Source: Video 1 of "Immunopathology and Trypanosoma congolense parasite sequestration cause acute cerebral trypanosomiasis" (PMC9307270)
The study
The authors infect C57BL/6J mice with one of two strains of T. congolense, a parasite that lives in blood vessels and causes animal African trypanosomiasis. They use intravital microscopy, among other methods, to count parasites and host cells in the vessels of several organs.

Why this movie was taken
The authors had no fluorescent parasites of strain 1/148, so they relied on injected dyes. It shows brain microvasculature of an anaesthetised mouse, day 6 after infection with strain 1/148, non-perfused (blood not washed out), under blocked flow. Hoechst (yellow-orange) stains DNA of both host cells and parasites. 70 kDa FITC-Dextran (greyscale) labels the space inside vessels; cell bodies show by contrast against it. Single panel, spinning-disc confocal. The printed clock runs from 00:00 to 00:24; its units are not stated, probably min:s. The scale bar length is not given.

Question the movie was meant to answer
With only these two dyes, can parasites and host leukocytes inside a brain vessel be told apart, and if so by what features?

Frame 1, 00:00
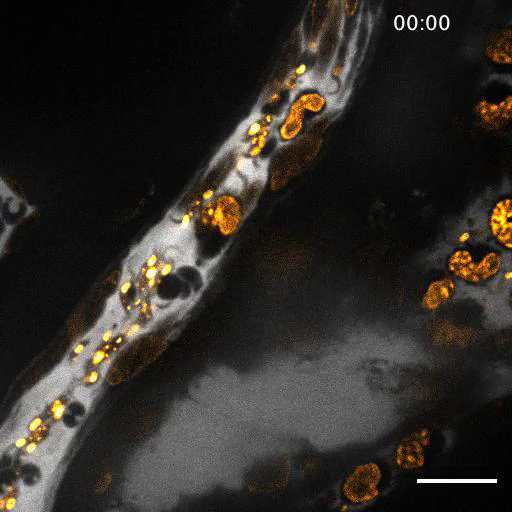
This is a brain microvessel, a tube of endothelium that normally carries erythrocytes past in single file or small groups, with few leukocytes, while its tight barrier holds large molecules in. *T. congolense* lives inside such vessels and, from other work, can anchor to endothelium by its flagellum (PMC11865532). With flow blocked, blood no longer sweeps cells along, so movement in later frames could reveal the parasites' own flagellar beating.

The test is whether DNA layout and body outline alone separate parasite from leukocyte. A trypanosome should carry a small nucleus plus a smaller, separate kinetoplast (its mitochondrial DNA) in a slender body. A leukocyte should have one large, textured, often lobed nucleus in a rounder cell.

By day 6 this vessel appears heavily parasitised: many small, intense Hoechst spots, some beside still smaller dots, sit in dextran-excluding bodies clustered along the lumen. Fragmented host nuclei could mimic some of these. Among them lie at least two much larger nuclei, one bent and lobed, probably a neutrophil or monocyte. Each covers roughly eight times the area of a parasite nucleus. Erythrocytes, lacking DNA, appear as smooth dark discs, several close to the parasite clusters. Dim, elongated nuclei along the wall are probably endothelial or pericyte. A broad, dimmer dextran pool beside the vessel shows no clear blood-cell outlines. It could be a vessel out of focus or dextran outside vessels, so barrier leak cannot be judged here.

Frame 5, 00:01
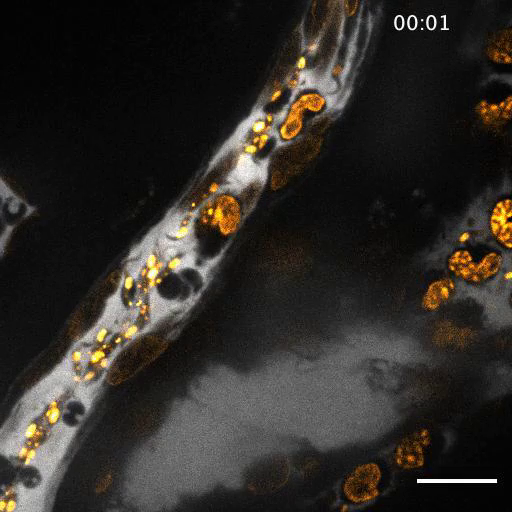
The small-DNA bodies are moving under their own power, which strengthens their identification as trypanosomes. Within one clock step two of them beside the rounder leukocyte move apart: one nucleus shifts up the vessel, the other down it behind a thin dark crescent, probably its slender leading end. Each has a much fainter dot trailing on the side facing the other, as expected of a trypanosome moving flagellum-first with its kinetoplast behind the nucleus. Below the mid-vessel bulge, nuclei that were apart now sit in a loose arc, while the uppermost one has moved up the vessel. The lobed leukocyte nucleus and the wall nuclei hold still, so neither residual flow nor tissue motion accounts for these opposite shifts. The likely driver is flagellar beating, which bends, turns or propels each slender body and carries its nucleus and kinetoplast with it.

Most other parasites stay within the same stretches of vessel. Flagellar attachment or crowding could hold them, though one step cannot show which. Nearby erythrocytes change outline slightly, probably nudged passively.

Bright dots abutting the rounder leukocyte nucleus barely move while these neighbours separate, so they may be that cell's own chromatin, or possibly engulfed DNA.

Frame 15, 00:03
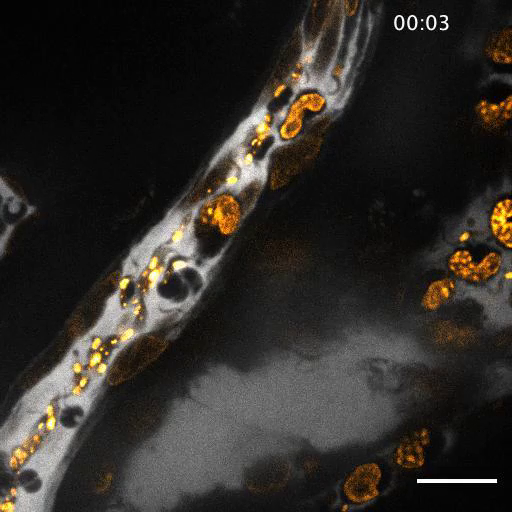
Some parasites now travel along the vessel while others writhe in place. The one that left the rounder leukocyte glides up beside the wall, dims as it slips partly out of focus, then shines in open plasma below the upper narrowing. A tiny dot follows behind its nucleus, fitting a trailing kinetoplast. Its neighbour continues the opposite way toward the mid-vessel group. Movement in both directions along one lumen means self-propulsion rather than leftover flow.

In mid-vessel, a parasite bends around two touching erythrocytes. Its nucleus travels from beside them onto their rim and stretches along the curve, while a small dot, probably its kinetoplast, appears at the erythrocyte edge partway through. Beating probably presses the body against this obstacle, though attachment is unproven. If the clock is in seconds, sampling is too sparse to resolve single beats.

Farther down, a thin dark thread now reaches from one cluster toward the next, probably a parasite's slender anterior end with its flagellum. The lower cluster's leading nuclei slide down the vessel, and the uppermost nucleus near the vessel's far end is lost, probably from focus.

Both large leukocyte nuclei keep their shape and place. The dots abutting the rounder one remain fixed too, which favours that cell's own chromatin or captured material over free parasites.

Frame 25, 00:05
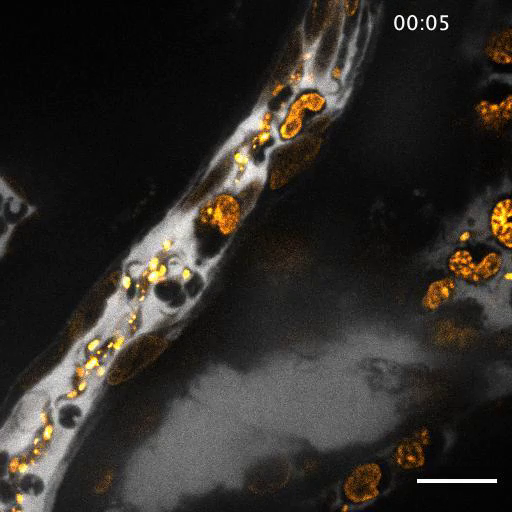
Two parasites close on each other below the upper narrowing and overlap at 00:05. One has come up from the rounder leukocyte, covering nearly two erythrocyte diameters since the start, about a third of a diameter per clock step. The other has edged down from the narrowing. Small dots trail behind the climbing nucleus in a slender dark body, the nucleus-plus-kinetoplast layout expected of a trypanosome, though crowding could add a neighbour's dot.

In mid-vessel, the parasite wrapped around the erythrocytes unbends. Its nucleus, stretched along their rim at the last step, becomes a compact oval, then lies in the cleft between them. The stretched form was therefore probably temporary bending, or blur from movement during exposure. The larger erythrocyte flattens, then a gap opens between it and its partner, and a third one stands out from beneath, as expected if a beating trypanosome pushes passive, deformable cells.

Thin loops now curve around the neighbouring plasma, probably slender body ends with their flagella. Farther down, the dark thread seems to arise from the upper cluster and curls over an erythrocyte, so my earlier picture of which cluster owns it is uncertain. The lower chain of nuclei bows into an arc.

The uppermost nucleus brightens, then dims again, favouring movement through the focal plane over departure. The large leukocyte nuclei hold their shape, so motility adds to DNA size and layout as a distinguishing feature.

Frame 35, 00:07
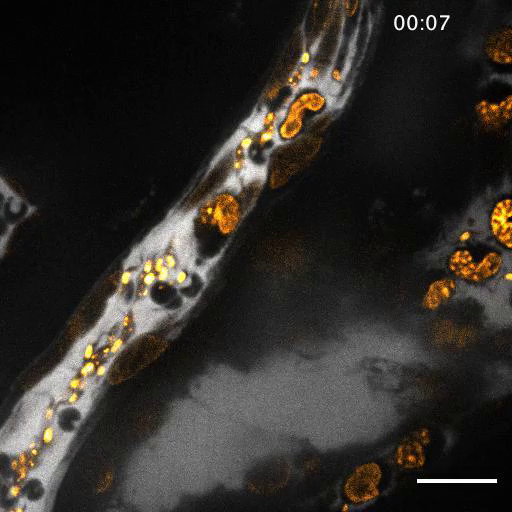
The two parasites that overlapped below the narrowing draw apart. One nucleus moves on up toward the lobed leukocyte, and the other settles just below, with tiny dots between them. They most likely passed each other, but two cells meeting and turning back would look the same, because their nuclei overlapped.

The parasites crowded beside the mid-vessel erythrocytes fan apart, then stay together, so this cluster consists of individually moving cells sharing a stretch of vessel. Their merged nuclei resolve into about seven compact ovals. This gives a rough parasite count, although a dividing trypanosome can carry two nuclei. A small dot, possibly a kinetoplast, now lies over one erythrocyte, probably as a parasite crosses above or below it. The erythrocytes shift but still touch.

The thin loops flatten or vanish, which supports mobile slender body ends over fixed structures. Farther down, the curled thread straightens off the notched erythrocyte and points toward the lower cluster. It meets the dark tip of a parasite there, so which cell owns it stays unclear. The lower arc of nuclei also loosens.

The uppermost nucleus brightens again, consistent with that parasite moving through focus. Both leukocyte nuclei hold their shape and position, including the dots on the rounder one, so the contrast in motility persists.

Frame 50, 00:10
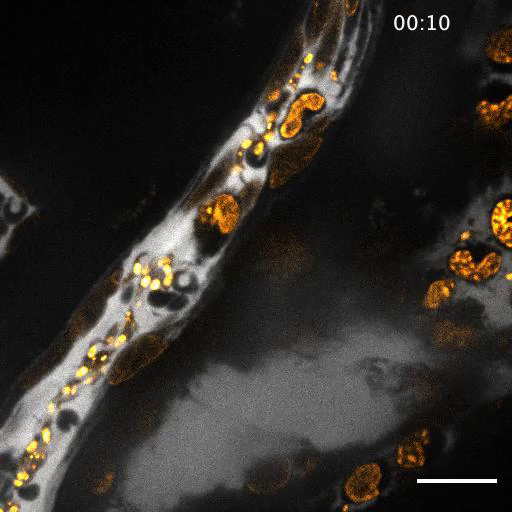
The parasites keep rearranging within their clusters, and the mid-vessel group draws together again. Between 00:08 and 00:09 its fanned nuclei close up, with the one nearest the erythrocytes rejoining the rest, and by 00:10 they form an open ring. This back-and-forth fits flagellar bending of cells held or crowded in place better than net swimming. The paired erythrocytes flatten into ovals. Their neighbour shows a dextran-bright centre, probably its biconcave dimple turned toward us, which suggests passive tilting under parasite pushing.

At the upper narrowing, a compact nucleus moves onto a dark round body, mimicking a small nucleated host cell. Because that nucleus arrived during the interval, a parasite overlying an erythrocyte is more likely, although a coiled parasite could look similar. A still image could therefore mislead here.

Farther down, dim nuclei brighten in the lowest cluster, probably as parasites move into focus. The large leukocyte nuclei again keep their shape and place.

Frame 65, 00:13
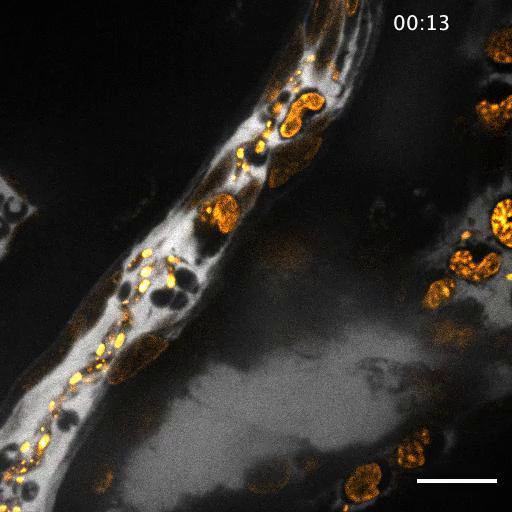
The mid-vessel parasites split from their open ring into two groups, showing again that they move individually. By 00:11 three nuclei line up on the side away from the erythrocytes, while others press against those cells as a bright streak. The streak lengthens at 00:12, then resolves by 00:13 into a compact nucleus with a separate smaller signal beyond it. It was therefore probably overlapping nuclei, or one smeared or bent by flagellar beating.

The erythrocyte with the dextran-bright centre becomes a uniformly dark disc beside the other two, as expected if passing parasites tilt a passive, biconcave cell.

Farther down, the parasites draw into a narrower file without leaving their stretch of vessel. Small dots near several ovals fit kinetoplasts, though crowding prevents reliable pairing.

At the narrowing, the nucleus stays with its dark round body but now lies toward its edge, so overlap with an erythrocyte remains likely but unproven. Both large leukocyte nuclei remain unchanged.

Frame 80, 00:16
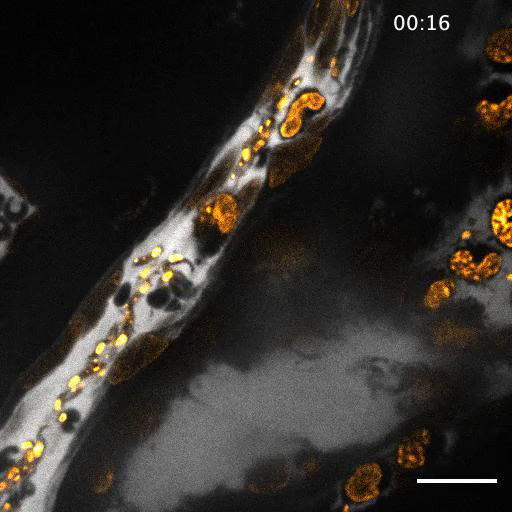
Individual parasites now show their layout more clearly. In the mid-vessel group, one slender dextran-excluding body carries a compact nucleus and, toward one end, a much smaller dot, probably its kinetoplast. Between 00:14 and 00:15 another nucleus moves above the erythrocytes, and by 00:16 a thin dark process arches from it over them, probably that parasite's anterior end and flagellum. The uppermost erythrocyte loses its uniform dark outline and shows dextran-bright arcs, probably from tilting or a parasite crossing it.

At the narrowing, the parasites draw into a file and the nucleus separates from the dark round body, which narrows. This strengthens the earlier reading of a parasite overlying an erythrocyte rather than a small nucleated host cell. Farther down, a nucleus arrives at the edge of the notched erythrocyte, recreating that misleading overlap. Below it, a wavy dark thread now rises from the large nucleus heading the lowest cluster, probably that parasite's slender end.

Both large leukocyte nuclei, and the dots on the rounder one, stay in place. The parasites are not all fixed to one spot: the nucleus heading the lowest cluster has slid about one and a half erythrocyte diameters down the vessel since the start, past the notched erythrocyte. Slow net travel therefore accompanies the local writhing.

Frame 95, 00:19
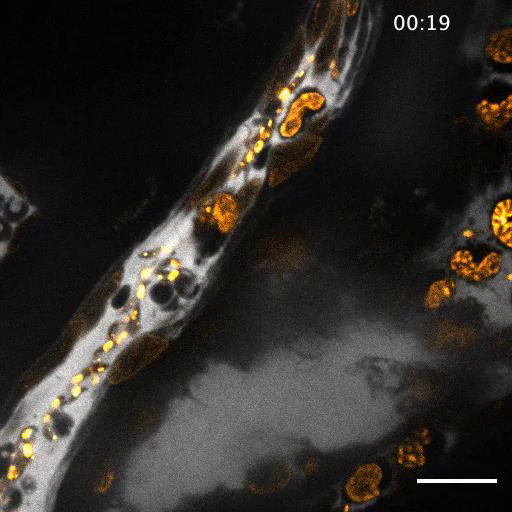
The parasites keep bending around the erythrocytes rather than leaving them. In mid-vessel, the arched process is hidden or straightened at 00:17, when two nuclei lie side by side. It curves again at 00:18, then is lost by 00:19 as nuclei crowd onto the erythrocytes' upper rim. Repeated arching favours a slender anterior end with its flagellum. The erythrocytes become rounder, and one keeps dextran-bright arcs, as expected if they yield passively.

Farther down, the nucleus overlapping the notched erythrocyte slides off and dims. The wavy thread above the lowest cluster fades by 00:18, probably straightening or leaving focus. At 00:19 a slender body with small Hoechst dots curves around the notched erythrocyte, probably the parasite that slid off it or another entering focus. The file above loosens into separate ovals while the lowest cluster tightens.

Alongside the lobed leukocyte, one parasite nucleus brightens as it creeps up the vessel, continuing a climb from the narrowing that has covered about one erythrocyte diameter. The lobed nucleus does not deform as it passes. The rounder leukocyte nucleus and its dots also hold still.

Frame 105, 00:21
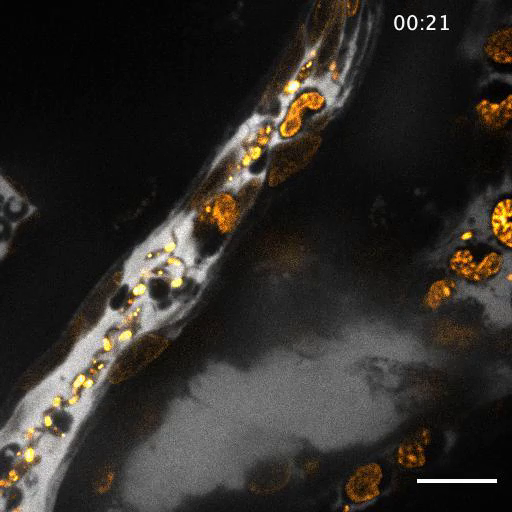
The parasites keep bending around the erythrocytes, and the mid-vessel group opens up again. At 00:20 its nuclei space out around a dextran-bright oval with a dark rim. By 00:21 a slender, hooked parasite body carrying DNA signal curves around bright plasma there, while a thin process, probably flagellar, reaches up the vessel from the topmost nucleus. Some bright arcs I assigned to a tilted erythrocyte may therefore be plasma encircled by a looping parasite. The erythrocytes beneath lose their rounded outlines, as expected of soft cells being pushed.

Farther down, the body curved around the notched erythrocyte keeps a compact nucleus on one side and tiny dots on the other as it shifts. This favours one parasite with a nucleus and separate kinetoplast, though an overlapping neighbour could contribute.

At the narrowing, parasite nuclei regroup. The brightest keeps climbing past the lobed leukocyte nucleus and is now nearly one and a half erythrocyte diameters above where it was at 00:09, so this is directed travel rather than wriggling on the spot. Both large leukocyte nuclei keep their shape and place, though the rounder one is gradually dimming.

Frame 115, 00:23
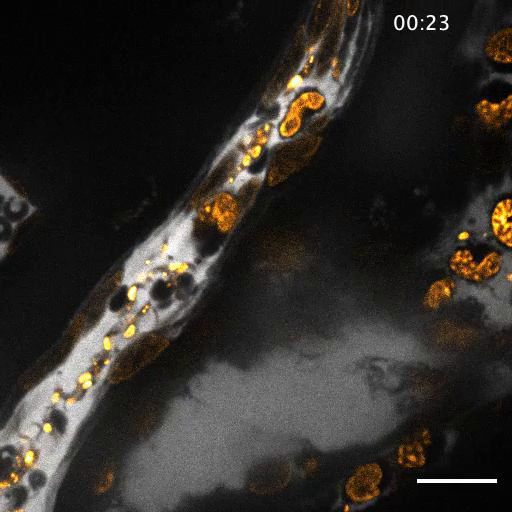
The mid-vessel parasites unhook from the plasma they encircled and crowd back onto the erythrocytes, so the looped posture was transient bending of a flexible body. At 00:22 the hooked body's nucleus sits above the erythrocytes, one of which shows a dextran-bright centre. By 00:23 neighbouring nuclei form a streak along the rim and the erythrocytes are rounder, darker discs, as expected of passive cells recovering shape or tilting back.

Just below them, a slender dark body carries two tiny adjacent Hoechst dots. These may be a duplicated kinetoplast in a dividing parasite, or kinetoplasts of two overlapping cells.

At the notched erythrocyte, the nucleus stays while the tiny dots opposite fade by 00:22, weakening my single-parasite reading. A dark thread now arches from that nucleus toward the lowest cluster, probably this parasite's slender end, though an overlapping neighbour could own it.

Both large leukocyte nuclei keep their place and overall shape while parasites writhe locally.

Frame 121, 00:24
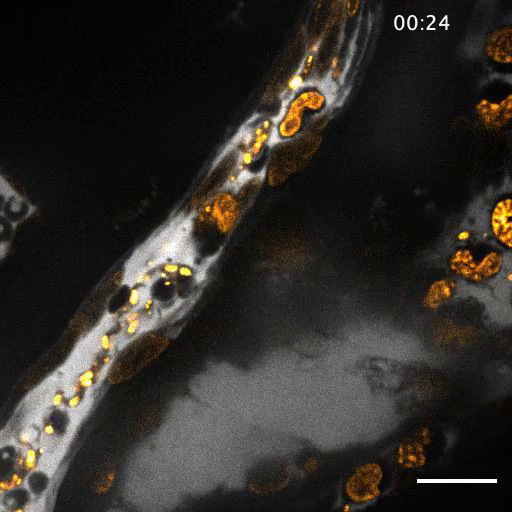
The mid-vessel parasites straighten out of their overlap, and the streak on the erythrocyte rim resolves into two compact oval nuclei along a slender dark arch. They may belong to two overlapping parasites or to one dividing cell. Much smaller dots now lie beside and over an erythrocyte, probably kinetoplasts of parasites crossing it. The paired tiny dots just below stay close together, leaving duplication or overlap unresolved.

At the narrowing, parasite nuclei draw into a file and a thin dextran-bright curve cuts across the dark cell beside them, probably plasma caught between a bending parasite and an erythrocyte. The parasite nucleus in open plasma higher in mid-vessel blurs, probably leaving focus.

The leukocyte nuclei stay in place. The rounder one is now almost a fifth dimmer than at the start, and the bright dot beside it has faded by about as much, while the lobed one has not faded. That cell has therefore probably turned or settled slightly out of focus, and the shared fading fits the dot belonging with it. The two dyes separate most cells here by nuclear size, a separate small DNA dot, slender outline and motility. Crowded or overlapping cells, and the origin of the dots beside the rounder nucleus, remain ambiguous.

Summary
*T. congolense* lives inside brain vessels and moves by a flagellum attached along its body. Little of that flagellum runs free (PMC4752354), so the thin dark threads here are probably tapered anterior ends. With flow blocked, two parasites beside the rounder leukocyte leave in opposite directions from 00:01, which shows self-propulsion. One climbs about a third of an erythrocyte diameter per clock step and meets another coming down below the narrowing at 00:05. If the clock is in seconds and an erythrocyte is about 6 µm, that is near 2 µm/s, far below the roughly 20 µm/s runs of free cells in mouse blood (PMC4752354). Others travel too: the nucleus heading the lowest cluster slides almost two erythrocyte diameters down the vessel by 00:24, and one climbs past the lobed leukocyte from 00:09 to 00:23.

Most parasites bend and regroup locally. In mid-vessel they bend around erythrocytes (00:03), fan out (00:07), form a ring (00:10), split (00:13), loop around plasma (00:21) and lie along the erythrocyte rim (00:24). The erythrocytes shift, tilt and change outline, probably passively. In a companion movie under open flow, three parasites swing their bodies while staying at fixed places on the wall. No such anchor point is clear here, so attachment and crowding both remain possible.

The lobed leukocyte nucleus keeps its shape and place. The rounder one stays put but dims by almost a fifth, probably turning or leaving focus. Neither visibly crawls or takes up a parasite.

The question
Partly. Most parasites and leukocytes can be told apart. Parasites have small, compact, bright nuclei, sometimes with a tinier separate dot, probably the kinetoplast, in slender dextran-excluding bodies (clearest at 00:16; trailing behind moving nuclei at 00:01 to 00:05). Leukocyte nuclei cover roughly eight times the area and are textured and lobed or rounded (every frame). Motility supports the distinction, above all opposite travel at 00:01 to 00:05, though still leukocytes over so short a clip prove little.

The limits are crowding and overlap. A parasite nucleus over an erythrocyte mimics a small nucleated host cell at 00:10 to 00:13, and the dots beside the rounder leukocyte nucleus remain unassigned. Without a parasite- or leukocyte-specific marker, identities here are inferred.

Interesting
1. The two parasites that separate beside the rounder leukocyte begin as a row of nucleus, dot, dot, nucleus (00:00), then move apart with the dots trailing. Bloodstream *T. congolense* stay joined by their posterior ends late in division (PMC5957336), so this could be two daughters parting. Chance neighbours are as likely; I have low confidence. Faster imaging with a body and flagellum label would show whether a bridge breaks.

2. Parasites stay around the mid-vessel erythrocytes throughout, bending along their rims (00:03, 00:19, 00:24). This could be adhesion or mere trapping without flow; I have low confidence in adhesion. Restoring flow, or mixing parasites with erythrocytes or inert beads in vitro, would test it.

3. Small Hoechst dots stay with the rounder leukocyte nucleus while nearby parasites move, and the brightest fades along with it. They could be that cell's own lobes or fragments, or engulfed parasite DNA. Association is fairly certain, origin is not. Z-stacks with leukocyte membrane and phagosome labels, plus parasite-specific DNA probes, would distinguish these.

4. The neighbouring dextran-dim region contains several large host nuclei and only a few parasite-like spots, the reverse of the main vessel. Parasites and leukocytes may distribute unevenly, but one focal plane makes this a low-confidence guess, and some nuclei may lie outside any lumen. Volumetric counts with endothelial and CD45 labels would test it.

